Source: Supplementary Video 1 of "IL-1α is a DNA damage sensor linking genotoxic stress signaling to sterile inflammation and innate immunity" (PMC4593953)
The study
The authors ask how cells handle IL-1α when their DNA is damaged, using cultured cells exposed to H2O2, UV, drugs or laser microirradiation, and UV-irradiated mouse skin. The IL-1α precursor carries a nuclear localization signal and can be found in the nucleus as well as in the cytoplasm.

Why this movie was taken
To follow IL-1α in living cells during oxidative, DNA-damaging treatment. B16 mouse melanoma cells stably expressing GFP-tagged IL-1α (green; brightness reports the amount of the tagged protein) are kept at 37 °C and 5% CO2 and imaged on a spinning disc confocal microscope. There is one green channel and a single panel. The first 5 s of playback show un-induced cells; the rest is during treatment with 100 µM H2O2, described as sub-lethal. The paper gives images every 30 min, but for 3 h in one place and 24 h in another, and the file has about 112 distinct frames, so the real timing is uncertain. No clock or scale bar is visible in the first and last frames.

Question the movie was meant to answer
Does the distribution of GFP-IL-1α within the cell change during H2O2 treatment, and if so, how and when?

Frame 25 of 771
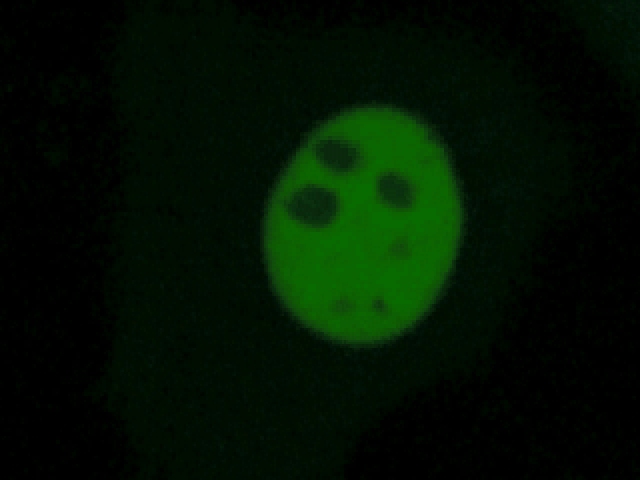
This melanoma cell holds nearly all of its GFP-IL-1α in the nucleus, the expected resting state, as this frame should fall in the un-induced opening seconds. The oval nucleus is about seven times brighter than the cytoplasm spread around it, which is only just brighter than the space beyond. From other work, the IL-1α precursor carries a nuclear localization signal in its N-terminal propiece and needs it to accumulate in nuclei (PMC10789739). At close to 60 kDa, the fusion should cross pores slowly by diffusion, so this gradient probably reflects active import. Any chromatin binding may be brief: in another cell line, resting IL-1α-GFP moved quickly within nuclei and followed DNA no more closely than GFP alone (PMC6092330).

Within the nucleus, the protein is spread almost evenly through the nucleoplasm, with no obvious bright foci. It is largely excluded from three large rounded bodies, almost certainly nucleoli, whose dense, rRNA-producing interiors keep many proteins out. Three smaller, fainter gaps may be small nucleoli, nucleoli partly out of the focal plane, or compact heterochromatin.

H2O2 will oxidize DNA and other targets. The test is whether damage leaves this pool in place, gathers it into foci, or releases it to the cytoplasm, where IL-1α could be secreted as an alarm signal. A rising cytoplasmic signal alongside nuclear loss would favour export over degradation or bleaching.

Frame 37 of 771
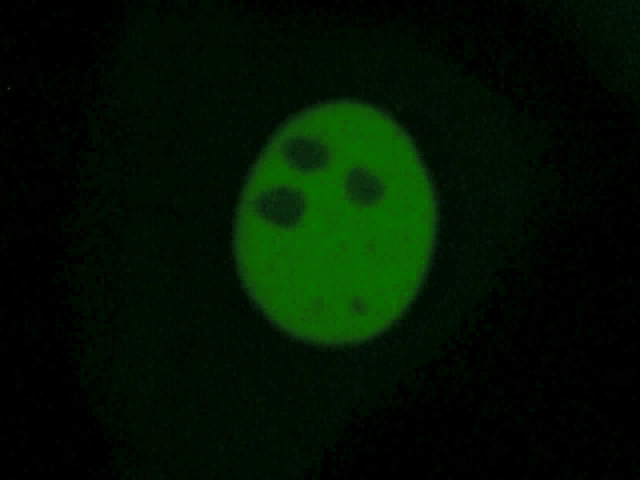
The melanoma cell keeps its GFP-IL-1α in the nucleus, with no visible loss of nuclear signal, no rise in the cytoplasm and no foci. Both frames probably still belong to the un-induced period, so this steadiness is a baseline: import appears to hold the pool in place, and bleaching is negligible over this single imaging step, whose real length is unknown.

The nucleus has moved sideways by about a seventh of its width, away from the neighbouring cell, and the faint cytoplasm has shifted the same way, its margin advancing in front and drawing in behind. The neighbour's edge stays nearly still, so the cell is probably crawling, with its cytoskeleton carrying the nucleus along, although stage drift could contribute.

The three large nucleoli travel with the nucleus and keep their arrangement. One of the fainter gaps has nearly faded, which fits a small structure slipping out of the focal plane, as the nucleus shifts or turns slightly, better than GFP-IL-1α entering it.

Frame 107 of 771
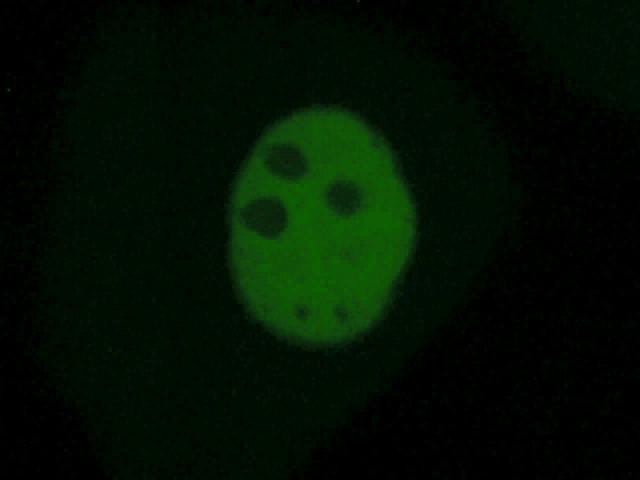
The nucleus still holds GFP-IL-1α far above the cytoplasm, but its signal now fades by about a sixth over four imaging steps, with the largest drop around the third. The cytoplasm stays level and no foci form, so this is not clear evidence of export. Bleaching, which seemed negligible earlier, is now a plausible cause, as is focal drift: the nuclear rim looks softer and one small gap has sharpened while others have faded. Partial degradation, or release diluted through the larger cytoplasm, remains possible. This probably still falls in the un-induced period, so the decline should not be credited to H2O2.

The nucleus also loses about a tenth of its sectional area, and one side of its smooth oval flattens and buckles. The cytoplasm keeps advancing away from the neighbour while its trailing margin retracts, so cytoskeletal forces from crawling may be deforming the nucleus, though a different optical section could contribute. The three large nucleoli keep excluding the protein and hold their arrangement, arguing against gross nuclear disruption.

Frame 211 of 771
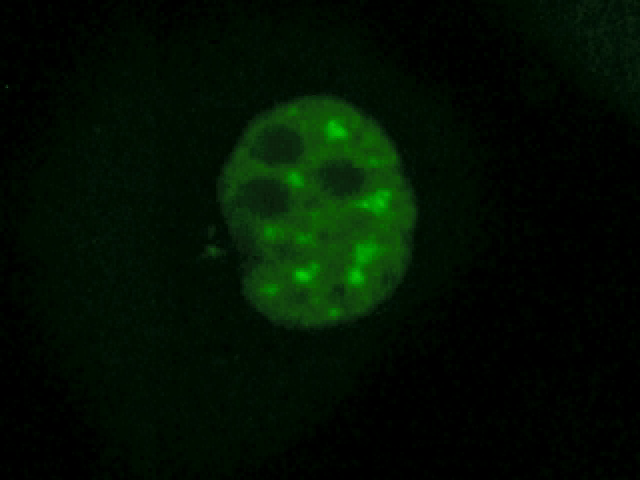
The nucleus is gathering its GFP-IL-1α from an even pool into about ten discrete foci, which soon hold nearly a fifth of the nuclear signal. The pool fades by about a tenth before the foci appear; while they form, the nucleoplasm between them holds nearly steady and so does the total in the section, so protein is redistributed rather than lost. Faint patches form first, then brighten and become irregular at roughly the same places, so IL-1α seems to accumulate at anchored sites. At usual playback rates, the first patches follow H2O2 addition closely, consistent with a response to oxidative stress.

The sites could be damaged chromatin, pre-existing chromatin domains or protein condensates; without a DNA or damage marker they cannot be identified as repair foci. The three large nucleoli still exclude the protein but look larger and softer-edged.

The nucleus first widens by about a tenth as its flank rounds out, then shrinks while a notch deepens on one side, and the cell's spread cytoplasm begins to draw in. Stress-related rounding or cytoskeletal pressure could drive both. A small GFP-positive spot appears beside the notch, possibly a vesicle, aggregate or autofluorescent body. The rest of the cytoplasm shows no clear gain, so bulk export is not evident.

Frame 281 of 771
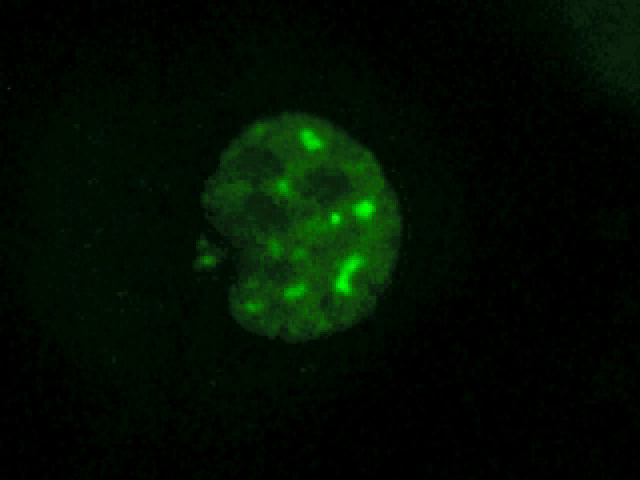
The nucleus is concentrating more of its GFP-IL-1α into sharper foci, whose share of the nuclear signal rises from about a fifth to nearly a third, while the number of bright bodies stays near a dozen. The nucleoplasm holds until late and then dims slightly. Two neighbouring foci join into one curved rod, and from the tail of an irregular focus a small round spot emerges and separates, leaving a compact body behind. The foci are therefore less firmly anchored than I suggested. Such joining fits condensates or clustering chromatin domains. Since the rod has not rounded up, a freely flowing droplet is less likely than a viscous or chromatin-bound assembly.

The whole cell is changing shape too: its spread cytoplasm draws in by about 15% and its margin turns rounder and softer, which fits stress-related rounding, though focus may contribute. The nuclear notch deepens into a broad bay, and the nucleoli become less distinct. The GFP-positive spot beside the bay grows into a bright cluster, and a few faint puncta appear elsewhere in the cytoplasm; these may be vesicles or aggregates, and a centrosome beside the cluster might indent the nucleus. I see no GFP-IL-1α passing into them, and the diffuse cytoplasm does not brighten, so bulk export is still unsupported.

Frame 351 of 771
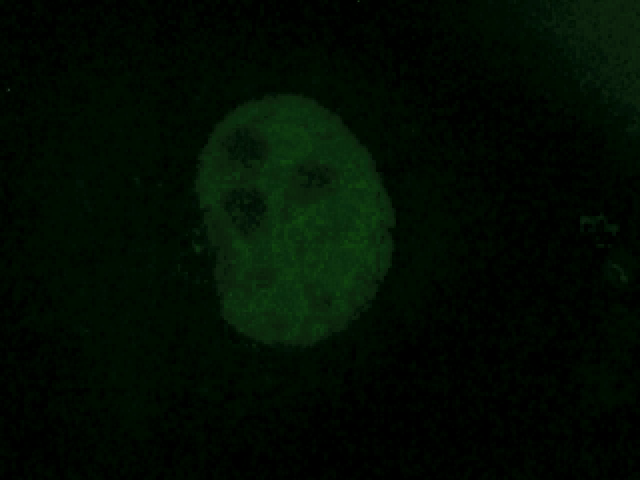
The nucleus loses its GFP-IL-1α foci and returns to a dim, nearly even distribution. It first loses about a quarter of its total signal while the foci soften and the rod straightens and shortens; the foci still hold almost a third of what remains. All of them then vanish between one recorded image and the next, as the nuclear section becomes about a fifth larger and crisp ring-like granules appear outside the cell. A focal shift therefore probably contributes, although it would have to hide every focus at once.

If the plane is comparable, IL-1α has left its clustering sites and dispersed, suggesting reversible binding. The nucleoplasm dims rather than brightens, but spread over the larger section its content is roughly unchanged, so the real loss came mainly before dispersal, through degradation, bleaching or release. The neighbour stays visible, arguing against simple loss of illumination. The cytoplasm shows no gain, and export remains unproven.

The nucleus is longer and its bay largely fills, perhaps because it relaxes or swells. Three nucleoli reappear as compact, well-defined exclusions in much their original arrangement, so their earlier blurring was not lasting disruption. The cytoplasmic cluster nearly disappears, as do the small puncta, which fits dispersal or a different plane.

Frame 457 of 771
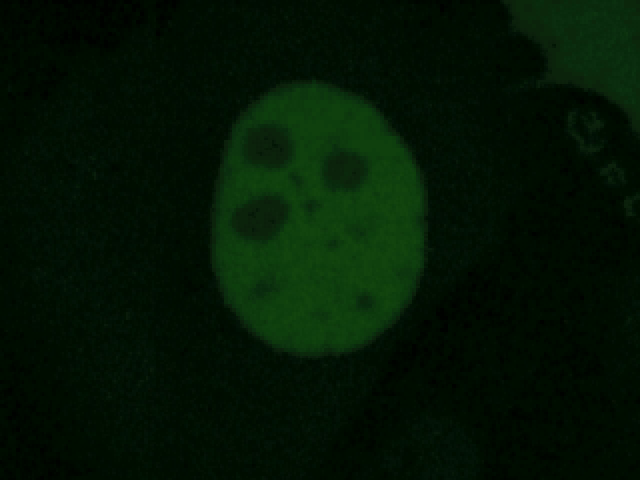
The nucleus regains a smooth oval shape and then a brighter, nearly even pool of GFP-IL-1α, with no foci returning. Shape recovers first: the remaining bay fills and the outline widens while the signal stays dim, so the nuclear section ends about a fifth larger, probably through relaxed cytoskeletal pressure or swelling.

Most of the brightening comes late. New synthesis with nuclear import could refill the pool, but the neighbour also brightens and its border sharpens, so changed focus or illumination probably contributes. The earlier dimming therefore need not mean lasting loss of IL-1α, and this rise cannot be read as a clean measure of recovery.

The nucleoli regain crisp, rounded borders and small exclusions reappear in the nucleoplasm, resembling the resting pattern. This fits reversible clustering and an intact nucleus after sub-lethal stress. The cytoplasm remains far dimmer, so nuclear retention persists or is restored, and bulk export is still unsupported.

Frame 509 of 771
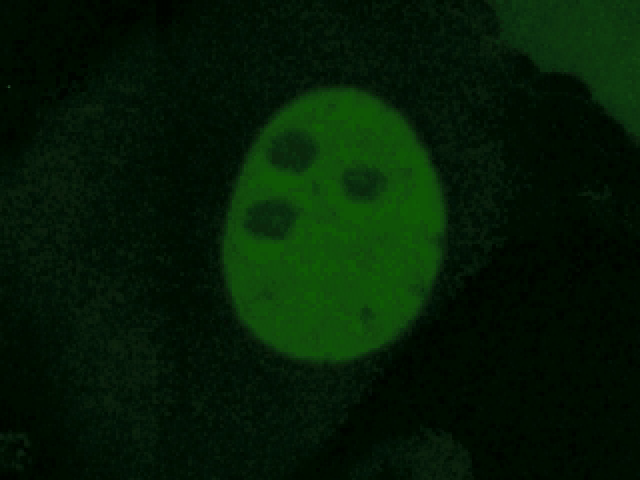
The cell now brightens in both compartments: the nuclear GFP-IL-1α pool climbs steadily and stays even, while the cytoplasm shows its first perceptible, faint rise, mainly late in the interval. Because the nucleus gains rather than loses signal, this is not net export. It better fits more tagged protein in the cell, probably from continued synthesis with import keeping most of it nuclear, with a small cytoplasmic share in transit or spilling over. The gradual rise makes a single focus jump less likely, but the neighbour brightens too, so drifting focus or stronger illumination could still contribute.

No foci return, so the earlier clustering has not resumed even as nuclear signal rises, which argues that abundance alone does not drive it.

The nucleus keeps its smooth oval while shifting and tilting slightly. The three nucleoli hold their arrangement but look somewhat smaller, and several small exclusions fade as the nuclear rim softens, more likely a changed optical section than nucleolar remodelling.

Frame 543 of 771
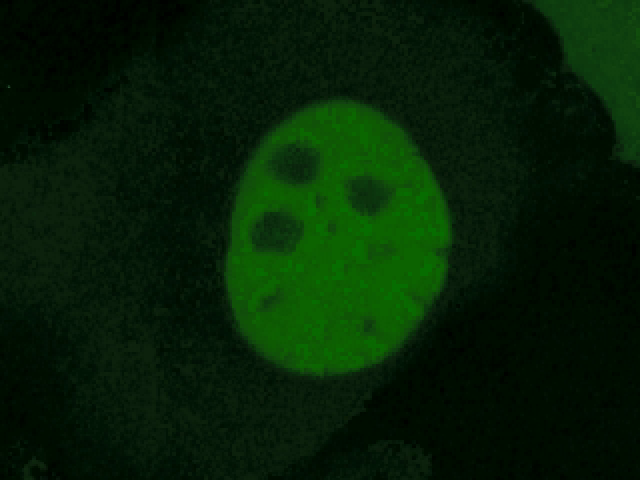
The nucleus keeps gaining GFP-IL-1α and still holds it as an even pool, with no foci. Its signal rises by about a sixth and climbs with each new image without levelling off. The cytoplasm brightens by about a quarter, proportionally more than the nucleus, although it stays far below it. Since both compartments gain, the cell must contain more visible tagged protein, and net export is not shown; but the balance between them is starting to tilt toward the cytoplasm. Synthesis outpacing import, or weaker import or faster exit, could each do this. The GFP-poor surroundings barely change, so stronger illumination explains little of the rise, though focus still matters.

Several small exclusions sharpen again between the nucleoli and near the nuclear rim, at about the places where they had faded. This supports the earlier reading that they are persistent structures, perhaps small nucleoli or compact chromatin, moving in and out of the optical section. The three nucleoli keep their arrangement.

The neighbour's scalloped border moves away from this nucleus, and dark lobes occupy the vacated space. The neighbour is probably retracting, although a thin, GFP-poor protrusion from this cell could be pushing in.

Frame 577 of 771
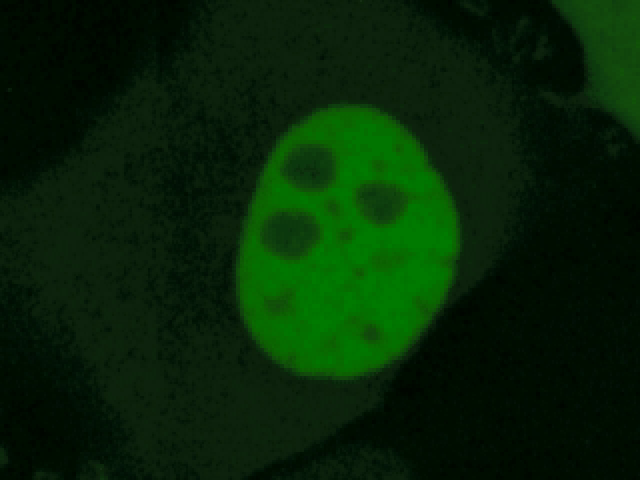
The cell goes on accumulating GFP-IL-1α in both compartments, and the cytoplasm now gains faster: its signal rises by about a third and fills in evenly across the cell, while the nucleus gains roughly 15%. The nucleus remains far brighter, but its lead over the cytoplasm is shrinking. Because the nucleus is also gaining, this is a shift in balance rather than proof of net export. Synthesis running ahead of import fits, as would slower import or faster exit; the movie cannot separate them. The neighbour's cytoplasm brightens too, while the GFP-poor surroundings hardly change, which argues against a general increase in illumination and suggests both expressing cells contain more tagged protein.

The pool stays free of bright foci. The three nucleoli keep their arrangement and look slightly larger, and extra small exclusions emerge between and beside them, which again suggests a shifting optical section. One flank of the nucleus gains a slight dent, far shallower than the earlier bay.

The neighbour's border withdraws further, but the dark lobes beside it now show faint granular contents. This makes simple empty space less likely and a GFP-poor protrusion more plausible, though whose it is remains unclear.

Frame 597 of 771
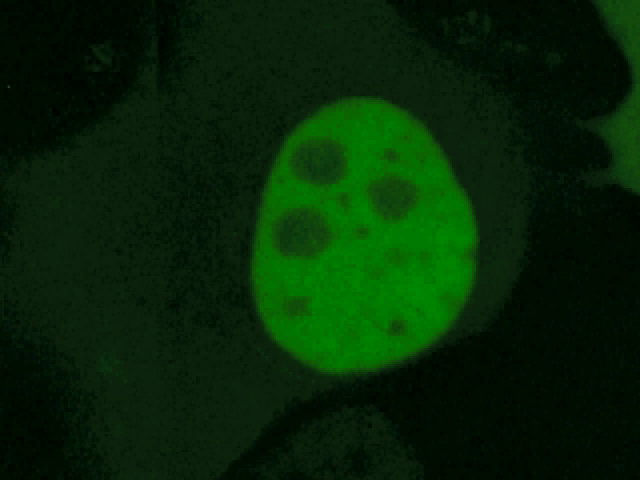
The nucleus holds its enlarged GFP-IL-1α pool roughly steady, so the previous rise has slowed. The signal stays even, no foci return and the cytoplasm gains nothing clear, which fits import and retention balancing any loss. A small faint patch now sits in the far cytoplasm, but it is too isolated and weak to indicate export.

The main activity is movement. The nucleus shifts toward the bright neighbour and becomes more egg-shaped, its small dent easing into a flattened flank. Cytoplasm spreads around that side while the cell's lower margin draws inward, so crawling or pressure from adjacent cells is probably reshaping both. The nucleoli and smaller exclusions travel together, showing that nuclear architecture is intact.

The dark lobes press further into the neighbour's border and carry granules. A dim dome with darker spots, perhaps a weakly expressing cell's nucleus, also enlarges below this cell. The dark surroundings I first called empty probably include GFP-poor cells, with the granules possibly autofluorescent organelles.

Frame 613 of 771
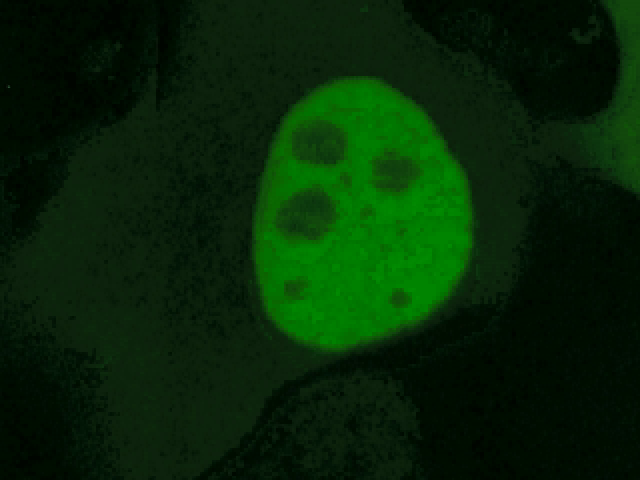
The nucleus keeps its GFP-IL-1α pool high, even and free of foci, with no matching cytoplasmic gain, so retention still holds and net export remains unsupported. The small cytoplasmic patch noted before has gone, so it was transient or left the optical section.

The cells around it are repositioning. This nucleus moves away from the dim dome below while the dome advances behind it, and the nuclear flank facing the dome flattens. Crowding from that probable neighbouring cell could be pushing on the nucleus, though this cell's own crawling could do the same, since its far cytoplasmic margin also retracts. The nucleoli travel with the nucleus and two large ones look flatter or more irregular, while several small exclusions fade, probably from a slight tilt or focus change.

The bright neighbour's withdrawal has partly reversed: the lower dark lobe is gone and faint GFP-positive cytoplasm bridges toward this cell. The remaining lobe is rounded, which fits a mobile protrusion of a GFP-poor cell.

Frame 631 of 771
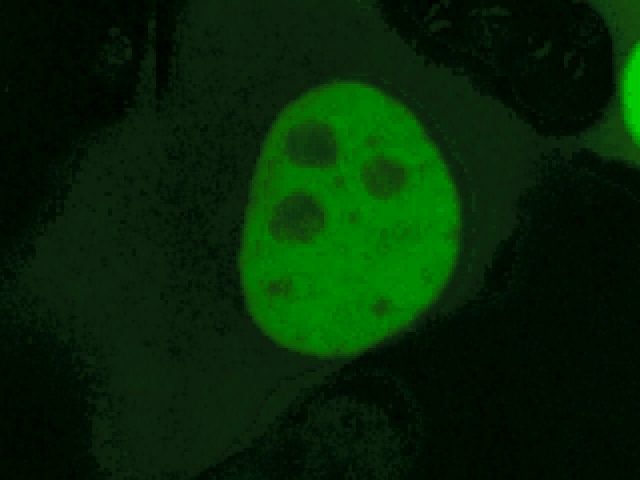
The nucleus keeps its GFP-IL-1α pool bright, even and free of foci, and the cytoplasm shows no clear gain, so net export is still unsupported. The bright neighbour now brings the edge of its own nucleus into view, far brighter than its cytoplasm and without obvious foci in the visible sliver. Nuclear retention is therefore not peculiar to one cell. The neighbour probably expresses more tagged protein, which would explain why its cytoplasm outshines this cell's without requiring release from the nucleus.

The nucleus drifts slightly away from that neighbour, and its dented flank smooths. The two distorted nucleoli round up again in the same arrangement, which fits a transient deformation or tilt rather than nucleolar damage. The dim dome draws back a little, so any pressure it exerted may be easing.

The GFP-poor lobe broadens between the two cells and reveals several curved granular structures. These look like organelles, possibly autofluorescent mitochondria or lysosomes, and strengthen the case that the lobe belongs to a third, barely expressing cell.

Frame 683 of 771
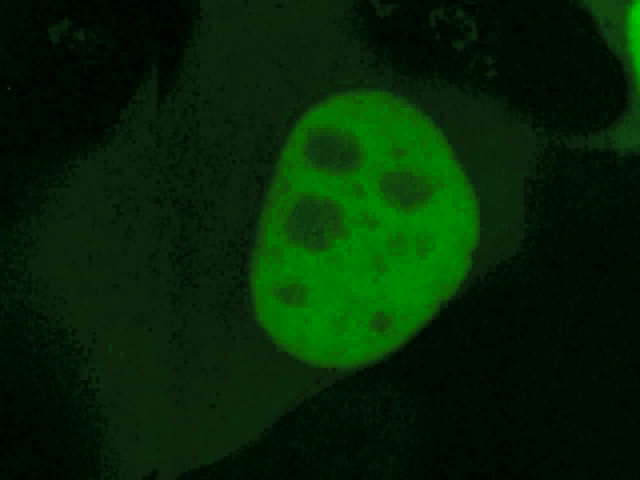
The nucleus keeps its GFP-IL-1α pool bright and free of foci, with the cytoplasm still far dimmer. This steadiness supports continued retention, or import balancing loss, and gives no sign of net export.

The main nuclear change is in the exclusions. One large nucleolus turns from round to wedge-shaped while several small gaps sharpen between the nucleoli and toward the opposite flank, and this pattern then persists. Because they change together early on, a slight nuclear tilt or new optical section is likelier than nucleolar damage, though real nucleolar remodelling is possible. The rounding I noted last time was therefore not a lasting recovery of shape.

The nucleus later shifts toward the bright neighbour, its lower flank straightening against the cell margin, where almost no cytoplasm is visible. Crowding or crawling could cause this, but the dim dome fades, so direct pressure from it is less certain. In the GFP-poor lobe, the granules gather into a curved cluster and then scatter, consistent with organelle movement in a living cell.

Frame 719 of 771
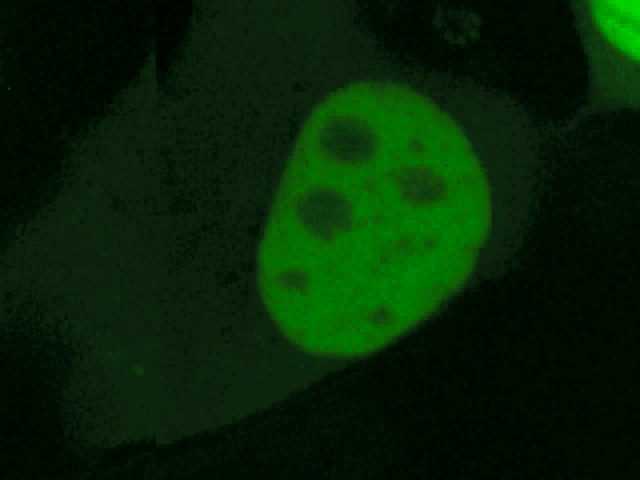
The nucleus keeps its GFP-IL-1α pool high and even, with no foci and no general cytoplasmic gain, so retention still holds and net export remains unsupported. A faint patch appears in the far cytoplasm, persists, then gives way to a smaller spot nearby. It could be a vesicle, small aggregate or autofluorescent organelle, and nothing shows the protein reaching it from the nucleus.

The cell is actively moving: its far margin spreads outward while its lower margin draws in, and the nucleus first follows the spreading side, then swings back toward the bright neighbour. Crawling with shifting cytoskeletal tension fits well. The nucleoli travel together, and one small exclusion fades and returns in place, again suggesting small changes of optical section.

The neighbour's nucleus comes further into view, strongly bright with darker bands that may be exclusions or folds. Its lower cytoplasmic border withdraws, leaving a thin strand toward this cell, probably a retraction fibre. The GFP-poor lobe's granules contract into a compact ring.

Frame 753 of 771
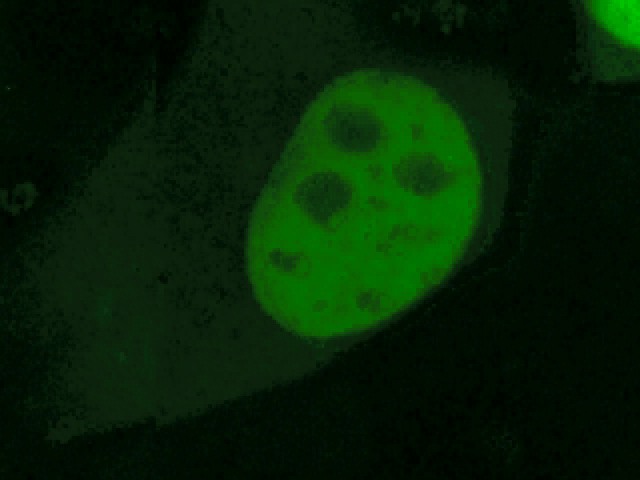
The nucleus still holds its GFP-IL-1α as one diffuse pool with no bright foci. The pool dims modestly and gradually, perhaps by a tenth, but the cytoplasm does not brighten in return, so net export remains unsupported. Bleaching, slight focus change or modest protein turnover could explain the loss. One long nuclear flank becomes softer and dimmer while small exclusions emerge between the nucleoli, which favours a slight tilt. The three large nucleoli keep their arrangement.

The cell draws in its margins beside the neighbour and on the far side, while its lower trailing corner tapers to a point, consistent with continued cytoskeletal remodelling. The thin strand toward the neighbour disappears, probably by retraction. Both nuclei shift the same way, so stage drift may account for much of the apparent nuclear movement.

The GFP-poor lobe's granules spread out again, and similar ring-like clusters appear in two other dark areas, one only transiently. They may be organelles of further barely expressing cells, but drifting debris is also possible, so they are weaker evidence for a third cell than I suggested.

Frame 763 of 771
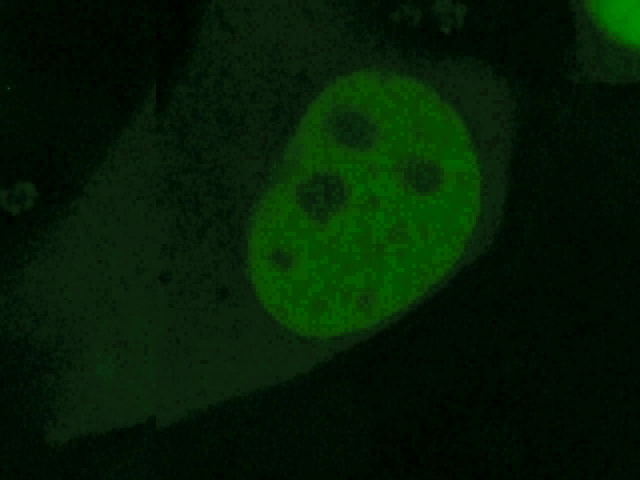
The cell shows no clear biological change. Its GFP-IL-1α signal slips by only a few percent at first, continuing the slow nuclear decline, and then drops by about a quarter at the end. During that last drop nothing in the field moves: the nuclear outline, the nucleoli, the cell margins and the neighbour all stay exactly in place, so the frames appear to repeat one recorded image while it darkens. The bright neighbour's nucleus dims at the same moment and to a similar degree. Release, degradation or bleaching of the protein cannot act within a single held image, so this late step should be read as playback darkening rather than as nuclear loss of IL-1α. The cytoplasm hardly changes, but a signal this near background responds poorly to such a step.

The remaining pool looks grainy, but nothing condenses into rounded foci like the earlier ones, and the grain is probably coding noise. The three nucleoli stay in place and look smaller only as contrast falls, so gross nuclear architecture appears intact. The last reliable state is a diffuse pool that is still mainly nuclear, above a cytoplasm that has kept its signal.

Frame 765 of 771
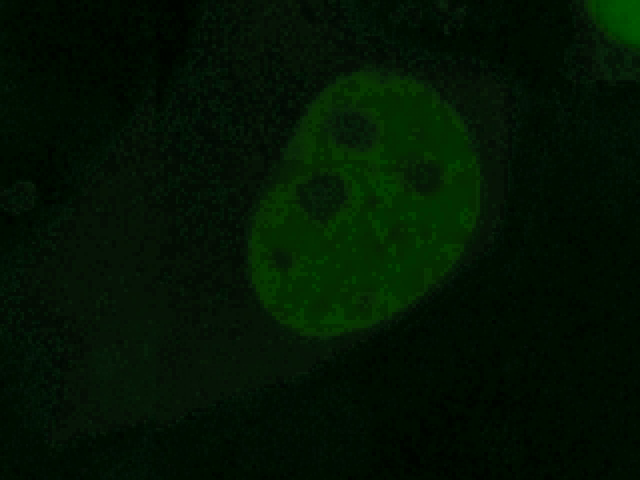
The melanoma cell shows no biological change here: the nucleus, cytoplasm, bright neighbour's nucleus and granular rings all darken together within about two frames, while every outline stays in place. Bleaching, degradation or release of GFP-IL-1α would be unlikely to strike separate cells and compartments so abruptly and alike, so this is most likely the video fading out at its end. The cytoplasm now darkens too, which completes the picture of a general fade.

The distribution is still informative. The nucleus remains clearly brighter than its cytoplasm, the three large nucleoli and the smaller exclusions keep their positions, and no foci appear; the blocky texture is compression. The last reliable state is thus a diffuse, mainly nuclear pool. The earlier clustering has not returned, and net export remains undemonstrated.

